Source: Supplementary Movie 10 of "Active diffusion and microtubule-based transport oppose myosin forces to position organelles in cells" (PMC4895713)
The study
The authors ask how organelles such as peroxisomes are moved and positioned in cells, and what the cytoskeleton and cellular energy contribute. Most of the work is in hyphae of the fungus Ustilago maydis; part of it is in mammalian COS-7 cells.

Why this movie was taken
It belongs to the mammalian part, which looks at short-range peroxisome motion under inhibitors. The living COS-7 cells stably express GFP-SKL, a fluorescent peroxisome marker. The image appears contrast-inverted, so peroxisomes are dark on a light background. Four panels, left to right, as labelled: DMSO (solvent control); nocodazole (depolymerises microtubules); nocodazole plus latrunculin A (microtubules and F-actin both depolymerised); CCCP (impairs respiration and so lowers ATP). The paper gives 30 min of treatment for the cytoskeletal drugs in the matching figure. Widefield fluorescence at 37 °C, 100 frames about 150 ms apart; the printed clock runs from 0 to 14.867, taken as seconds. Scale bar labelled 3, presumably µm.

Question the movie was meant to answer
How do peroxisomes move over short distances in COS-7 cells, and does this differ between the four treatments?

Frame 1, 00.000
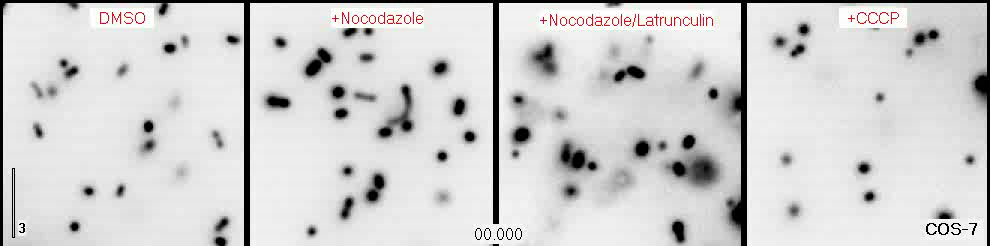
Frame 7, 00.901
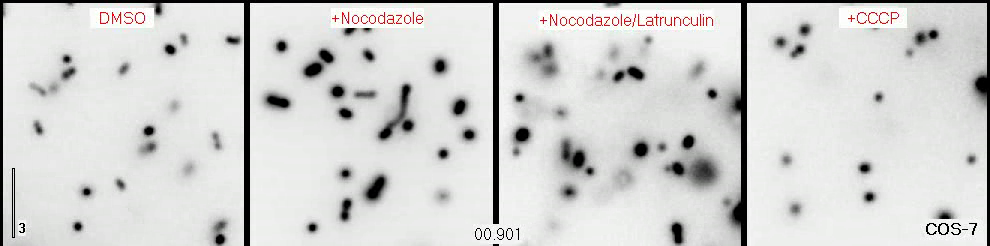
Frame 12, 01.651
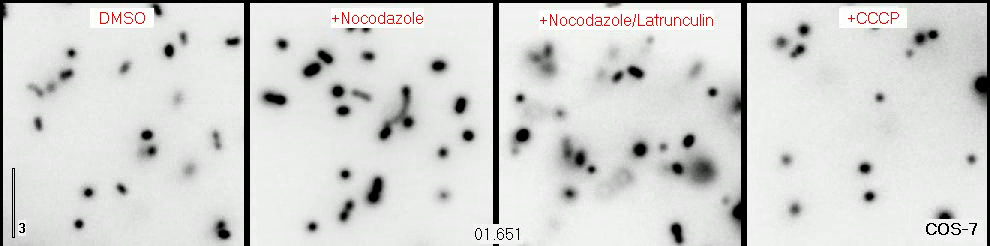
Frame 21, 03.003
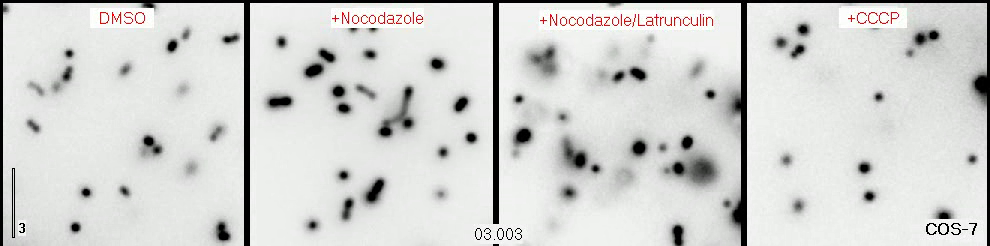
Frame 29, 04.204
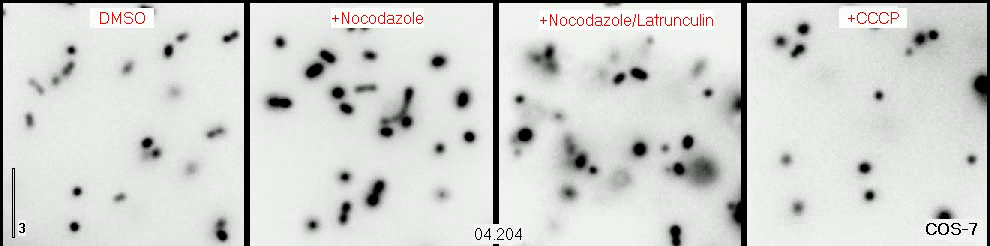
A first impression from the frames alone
Treatments change how motion grows with time as well as how large it is, and confinement tightens when F-actin is removed. From the notes' own values, typical displacement between 1 s and 3 s grows 0.16 to 0.27 µm (about 1.7x) in DMSO, 0.13 to 0.20 (about 1.5x) in nocodazole, 0.09 to 0.11 (about 1.2x) with latrunculin added, and not at all in CCCP (0.04 to 0.04). Free diffusion predicts about 1.73x. The control therefore looks nearly diffusive and the other cells increasingly caged. A rise in viscosity alone would shrink steps but keep the growth. The surprise is that depolymerising an actin mesh might be expected to loosen cages, yet motion saturates more. My inference is that actin activity helps organelles escape cages made of something else, such as ER contacts, intermediate filaments or crowding. Rounded values, localisation noise (which flattens growth, especially in CCCP) and one cell per condition limit this.

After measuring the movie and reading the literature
Drug-treated peroxisomes look more caged; exponents already printed
In one filmed cell field per treatment, 12 of 22 peroxisomes stayed clearly confined after both microtubules and actin were removed, against 2 of 24 with microtubules alone removed; the source paper already prints this ranking in a figure, where the double-drug effect is much weaker.

What cannot be tested comes first. There is one field per treatment, no latrunculin-alone cell and no fixed cell, so nothing here identifies a cage or proves a mechanism.

What is seen: after removal of both microtubules and F-actin, 12 of 22 tracked peroxisomes had a motion exponent of 0.5 or less, against 2 of 24 with microtubules alone removed and 1 of 16 in DMSO. From about 1 to 3 s, displacement grew 1.23-fold in the double drug, 1.60 in nocodazole, 1.55 in DMSO and 1.16 in CCCP; free diffusion gives 1.69. The graded series of the first reader is therefore only partly right, because control and nocodazole do not differ in growth and CCCP lies too close to the localisation floor to rank. The double-drug step survives drift removal and three detector settings. Free diffusion with 10-20 nm error never gave it in 1000 runs, and neither shrinking nor slowing the nocodazole curve reproduces it.

Several results pull the other way. Five of the 22 still look diffusive. In the first half of the movie the double-drug growth is 1.45, close to nocodazole's 1.52, and DMSO falls to 1.16 in the second half. The fungal drug movie, with few tracks, goes in the opposite direction. An untreated COS-7 cell contains no equally confined group of neighbours (0 of 217, overlapping), but it is one cell.

The paper already prints the ranking. Fig. 7d gives 1.06, 1.04, 0.83 and 0.71 for control, nocodazole, nocodazole/latrunculin and CCCP from 200-480 peroxisomes, while its legend calls all curves linear. The filmed double-drug field is not typical of that pool: exponent 0.65 rather than 0.83, and half the squared displacement at 2.4 s. A 20 nm error could by itself bring free diffusion near 0.83. Fungal lipid droplets show no extra drop with latrunculin.

Inferred: without microtubules, some wandering is driven through F-actin, and its loss leaves weakly driven organelles in a restraining cytoplasm, made more striking by this field. A review reports that actin loss reduces short-range peroxisome motion when microtubule transport is already lost, and that ER tethers hold peroxisomes back; endosome traps elsewhere resist latrunculin. Escape from non-actin cages is compatible but untested. Noise-corrected tracks from many double-drug cells, with latrunculin alone, myosin inhibition and ACBD5 or vimentin loss, would decide it.

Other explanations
1. Field or cell difference alone, about 20%. For: one field each; the double-drug field is twice as restrained as the pool and hazy. Against: in one untreated cell, hazy regions keep 0.74-0.84, and no group of 22 neighbours reaches 0.47 (0 of 217, lowest 0.64); these groups overlap, so they are far fewer than 217 independent tests, from one untreated cell.
2. Localisation noise. Movie, Noc+Lat: excluded as sole cause for 10-20 nm (0 of 1000 runs). Paper's pooled 0.83: open, because pure diffusion with 20 nm error gives an apparent 0.82-0.89. CCCP: large share.
3. Viscosity or amplitude change only: does not fit these fields; not excluded for the pool.
4. Tracker error, blur or overlap, about 5% (a check against).
5. First reader's specific form, actin activity freeing organelles from non-actin cages (ER contacts, intermediate filaments, crowding), about 15%, overlapping the best account. Nothing here labels ER or filaments. Neighbours do not move together beyond 0.8 µm in Noc or Noc+Lat (pairs under 0.8 µm in Noc correlate at 0.49, n = 3, which can be overlap), so no large shared network motion is seen.

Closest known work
Nearest: PMC4895713 (source, opened): same cells, drugs and order of exponents, printed in Fig. 7d. Left as new: only that the filmed double-drug field is more confined than the pool, and an untested cage reading.
PMC7966214 (review, opened): actin loss has no effect on peroxisome motility in control conditions but strongly reduces short-range oscillation when Pex14-microtubule transport is lost; ER tethers restrain peroxisomes. Same microtubule-loss context; no exponents in the passages read.
PMC10939199 (opened): A549 endosome traps unchanged in width by latrunculin A or nocodazole alone, intermediate filaments proposed; VSV inclusion-body traps widen with latrunculin. Similar non-actin cage idea; other particles, single drugs, no tightening.
PMC5294785 (opened): ACBD5 silencing increases peroxisome displacement; no actin test in passages read.
PMC6125338 (opened): vesicle diffusivity down 10-40 fold with blebbistatin, within about 2 fold with cytochalasin D.
PMC2737638 (opened): latrunculin B raises bead MSD, the opposite sign for passive particles.
PMC2975642 (opened): RhoA and myosin IIA associate with peroxisomes; oscillations persist in nocodazole.

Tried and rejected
Drift or shared vibration (little change). Noise plus free diffusion for Noc+Lat (0 of 1000 runs). Amplitude-only and time-stretched Noc curves. Detector and crowding. Dense region as sole cause (0 of 217 overlapping groups, one cell). Shared neighbour motion beyond 0.8 µm (none). U. maydis Movie 4 as a replicate (too few tracks and opposite direction). A graded four-step series (DMSO vs Noc p = 0.67, Noc+Lat vs CCCP p = 0.40). No frozen or repeated frames in whole-frame differences.

